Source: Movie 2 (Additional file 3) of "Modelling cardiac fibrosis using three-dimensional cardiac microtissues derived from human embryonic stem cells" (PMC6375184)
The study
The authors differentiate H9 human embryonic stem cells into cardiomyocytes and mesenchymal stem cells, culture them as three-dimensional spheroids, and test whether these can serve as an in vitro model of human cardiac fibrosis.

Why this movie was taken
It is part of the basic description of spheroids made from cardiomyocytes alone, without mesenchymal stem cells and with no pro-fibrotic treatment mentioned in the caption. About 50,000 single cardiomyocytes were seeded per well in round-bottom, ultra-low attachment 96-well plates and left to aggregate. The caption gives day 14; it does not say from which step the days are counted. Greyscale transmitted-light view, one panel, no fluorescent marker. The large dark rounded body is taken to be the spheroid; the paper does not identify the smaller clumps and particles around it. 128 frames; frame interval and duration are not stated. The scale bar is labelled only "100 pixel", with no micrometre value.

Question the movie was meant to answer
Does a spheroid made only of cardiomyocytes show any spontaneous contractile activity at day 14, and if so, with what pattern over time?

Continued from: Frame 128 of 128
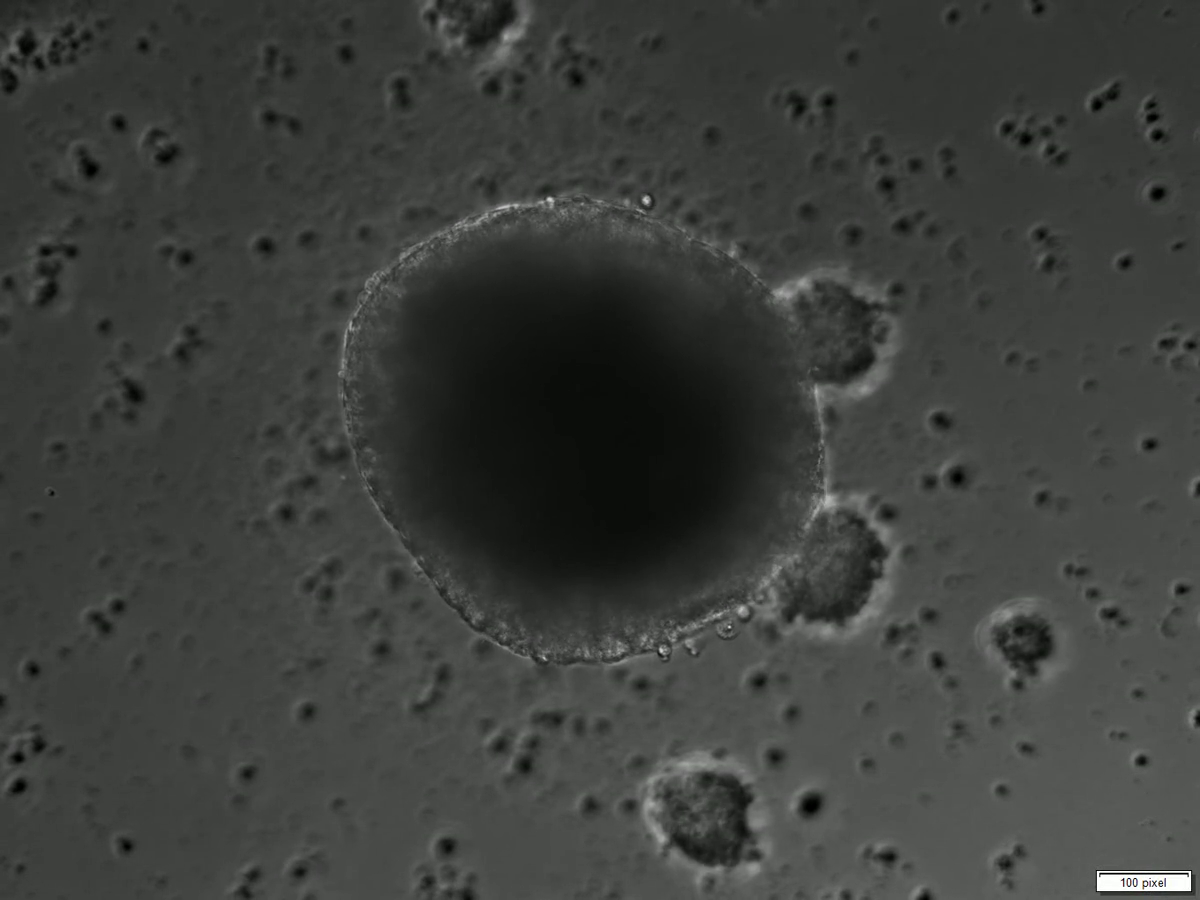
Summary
The cardiomyocytes form one compact microtissue that beats repeatedly without mesenchymal cells or any reported stimulus. It contracts near frames 6, 15, 24, 34, 42, 51, 60, 70, 79, 88, 97, 106, 116 and 125: 14 strokes, on average 9.2 frames apart, with no miss, extra beat or loss of amplitude. Between beats the rim lies in and nearly still. At each beat the outline springs out in about two frames, gaining roughly 1.5–1.8% in area, then returns more slowly. The lower rim shortens by about 7% while the upper and free sides are stretched by 3–5%. Particles outside stay still, so the tissue itself is moving.

In other work, such cells pace themselves through pacemaker currents and calcium cycling, and gap junctions spread the action potential. That probably happens here: calcium release engages the sarcomeres, then reuptake allows relaxation. Neither calcium nor voltage was measured. Outward movement is the likely contraction phase: it starts from stillness, begins on all borders almost together and is faster than the return. A companion spheroid with mesenchymal cells, whose long pauses leave no doubt about rest, also widens at each beat.

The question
Yes: this cardiomyocyte-only spheroid shows rhythmic activity, apparently spontaneous. The movie answers clearly that it beats and does so regularly. Intervals stay between 8.9 and 9.8 frames and peak displacement varies by only a few per cent, so differences between beats are at the sampling limit.

The answer is partial on mechanism and rate. Without a frame interval, beats per minute cannot be given. In other work, cardiomyocyte-only microtissues from human embryonic stem cells beat spontaneously about 24 times a minute (PMC4922542), but this movie cannot be compared with that. Without force, voltage or calcium signals, the contraction phase and pacemaker are unproven. Spontaneity rests on no stimulus being mentioned. One spheroid cannot show how common this is.

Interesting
1. The tissue widens when it contracts, yet its lower rim shortens. Cells may be aligned or strongest along that rim, and the tissue may also thin along the viewing axis. Confidence: high for the pattern, moderate for outward as contraction, low for the cause. Test: side-view or volumetric imaging at high speed with a calcium dye, then sarcomere staining.

2. The upper flanking clump shifts slightly toward the tissue with the stroke, clearly in the middle and later beats, while free particles do not. It is probably attached and pulled; the lower clump also shifts a little, later in the cycle. Whether either is cardiac or electrically coupled is unknown. Confidence: moderate for the attachment, low for the identity. Test: stain for cardiac troponin, N-cadherin and connexin 43, and image calcium in both bodies.

3. Onset is nearly simultaneous, but relaxation is staggered: the upper and lower rims give way first and the free side stays out longest. This argues against slow conduction as the cause of the late free side and favours uneven stiffness, anchorage or calcium removal. Confidence: fairly high for the timing, low for the cause. Test: optical voltage and calcium mapping, repeated after rotating the spheroid.

